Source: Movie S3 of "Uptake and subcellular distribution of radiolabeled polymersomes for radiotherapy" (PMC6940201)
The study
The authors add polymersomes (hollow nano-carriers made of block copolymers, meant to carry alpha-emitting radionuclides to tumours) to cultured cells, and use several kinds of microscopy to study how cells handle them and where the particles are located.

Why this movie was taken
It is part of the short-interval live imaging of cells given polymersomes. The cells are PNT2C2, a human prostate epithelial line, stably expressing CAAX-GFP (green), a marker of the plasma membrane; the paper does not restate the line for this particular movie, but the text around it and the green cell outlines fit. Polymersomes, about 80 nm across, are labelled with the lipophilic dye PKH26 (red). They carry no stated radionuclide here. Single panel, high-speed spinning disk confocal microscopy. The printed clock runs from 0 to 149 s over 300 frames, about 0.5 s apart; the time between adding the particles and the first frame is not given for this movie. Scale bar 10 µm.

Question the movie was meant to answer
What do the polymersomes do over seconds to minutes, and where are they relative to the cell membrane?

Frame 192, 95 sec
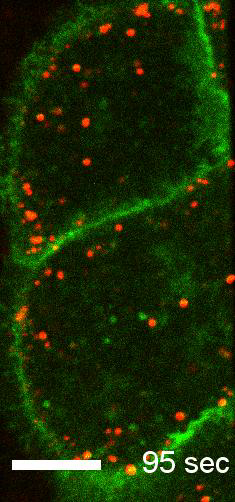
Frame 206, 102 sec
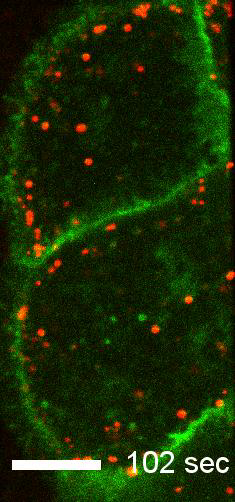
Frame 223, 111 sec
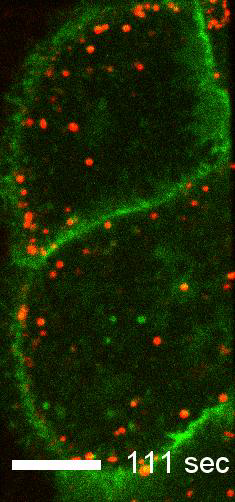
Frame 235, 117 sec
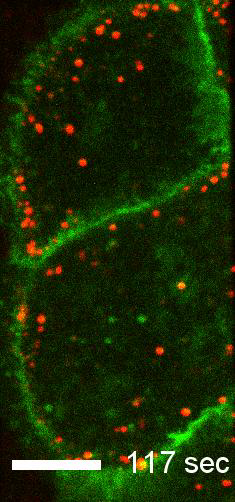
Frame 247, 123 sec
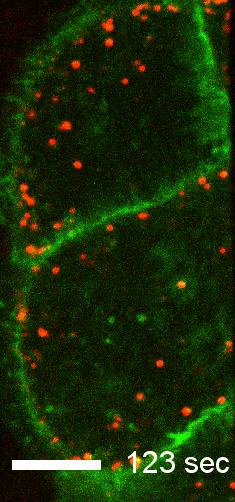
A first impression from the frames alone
An endosome becomes more GFP-positive while it lingers at the internal GFP patch. Seen: a spot that looks mainly PKH26-positive early on shows clearly stronger GFP overlap from roughly 102 s to 140 s, while it curves around and rests beside a persistent diffuse GFP patch. Similar-sized PKH26 spots nearby do not change as much. Constant bleed-through predicts a fixed ratio to PKH26, so a rise in one spot would not fit it. Inference: the endosome could gain CAAX-GFP membrane by fusion or contact with a recycling or Golgi-like pool, or simply overlap that pool in depth.

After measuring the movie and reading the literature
Green rise is the endosome crossing a patch
One red, particle-carrying spot really looks yellower for about 40 seconds, but within measurement error the extra green is what the green patch at that place already had, and the spot loses it on moving off while the patch stays behind.

An endosome that fused with a pool of membrane marker should carry marker away. This one does not, in the one visit the movie offers (1 spot, 1 cell). The decisive controls, a z-stack, a PKH26-only sample and compartment markers, do not exist here.

The spot was followed through all 300 frames. It drifts below a diffuse green patch, moves up into it from about frame 206, sits near its brightest part until about 284, then slides out to the left. Raw green goes from about 100 to about 140 and back to 82. The yellowing is therefore real, but tied to position, and its reversal within the first reader's own frame range went unmentioned.

The patch was there first. Pixels the spot later covers read about 69-77 before it came and 84-94 after it left. With the mean of before and after subtracted from those same pixels, the spot's own green is 60.1 during its stay and 60.5 earlier; before alone gives 67.9 and after alone 51.9, so zero gain lies between them. A synthetic gain of 20 levels would show; one of about 8 could hide. Images show the spot leaving while the patch remains.

Other spots mostly agree. In this movie raw green was higher on brighter background in 13 of 14 crossing tracks, while own green stayed within 10 levels in 11 of 14. Agreement is imperfect: in S2 only 2 of 5 tracks stay within 10 levels, and across eight S3 tracks the median slope is 0.84, below the ideal 1.

The suggested ratio test fails, since about half the disc's red pixels are clipped. Compression could shift green by a few levels, not by 45.

Further evidence runs against a simple constant signal. The spot leaves with own green of about 37-46, lower than before, and the patch core ends brighter. Taken literally, that is delivery of GFP to the patch, to which I give about 3-4%: local total green is not conserved, and spots away from the patch show comparable changes.

All four source figures were opened. The paper says polymersomes are encircled by CAAX-GFP and cites Movie S3 for directional motion; it plots no green time course. The nearest paper opened describes coincidental colocalisation of moving objects as a known pitfall, including for nanomedicines. An internal CAAX pool is expected; kiss-and-run between endosomes is known elsewhere.

Seen: a reversible overlap. Inferred: no exchange. Untested: depth and compartment identity. The inference of GFP gain is not supported, and interest is low.

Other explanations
1. Stable gain of CAAX-GFP by fusion (about 2%). Needs retained green after leaving; it came out against: raw 82 at the end against about 96 at the start.
2. Docking with reversible gain (about 5%). For: co-residence of about 40 s, and about +8 with the before-background. Against: -9 with the after-background, and no gain with the mean. A small reversible gain is not excluded.
3. Delivery of GFP from spot to patch (about 4%). For: spot minus ring falls from about 80 to 42, below its starting 65; the vacated core reads 84-94 against 69-77 before. Against: summed green in the surrounding 20-px disc falls from 65.2k (281-288 about 65.2-65.3k) to 63.1k at 297-300 instead of being conserved, though a slow decline contributes; other spots away from the patch change by about 30-65; clipped red can hide dimming or a depth change.
4. Codec chroma error alone (under 1%). Chroma is blocky with a 16-px period; JPEG 4:2:0 simulation gives SD 2-4, worst 50-73 around a true 63. Enough for the +8, not for the raw rise of about 45. Actual codec not identified.
5. Fixed bleed-through with no patch contribution: rejected, as it predicts no tracking of background; 13 of 14 S3 tracks were brighter on brighter background.

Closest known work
PMC3759922 (opened, passages; nearest): coincidental colocalisation of moving objects cannot be told from true interaction, and two independent objects passing close give false positives, including in nanomedicine trafficking. Same pitfall; it uses two-colour trajectory correlation, here same-pixel background is used. Nothing biological is left as new: this is one more example of that pitfall.
PMC6940201 (opened; source): CAAX-GFP around internalised polymersomes and Rab4a organelle merging; no GFP time course.
PMC9359993 (opened, passages): kiss-and-run of Rab5 and Rab11 vesicles on SNX1 sorting endosomes in worms and HeLa. Similar stay-and-leave motion, but with identified compartments, tens of events and knockdowns.
PMC7793866 (opened, passages): CAAX-bearing GFP-PRL-1 on plasma membrane and endomembranes with rapid exchange; cites Choy 1999 (not opened) for CAAX targeting to ER and Golgi, so an internal patch is expected.
PMC7893820: title and abstract only.

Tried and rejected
- GFP/PKH26 ratio: computed (0.13-0.41), rejected because red is clipped.
- Ring background alone: suggested a gain to about 80; replaced by same-pixel background because the patch is peaked.
- Codec phase: mean green deviates by only -4.5 to +3.4 with distance to 16-px edges.
- Defocus from red area: flat at about 54-56 px in frames 214-292, 51-52.5 at 293-300; weak because of clipping.
- Conservation of green for a deposit: total fell; weak because of slow decline.
- S2 additivity: only 2 of 5 within 10 levels; small and noisy, so it neither repeats nor refutes the S3 result.
- The unfiltered S2 track list includes fixed overlay graphics; a check removed near-stationary tracks.
- Unpursued lead: track (174,417) to (195,413) rises from about 20 to 74 spot-minus-ring over frames 173-283 at clipped red; focus, bleed-through or membrane could all explain it.

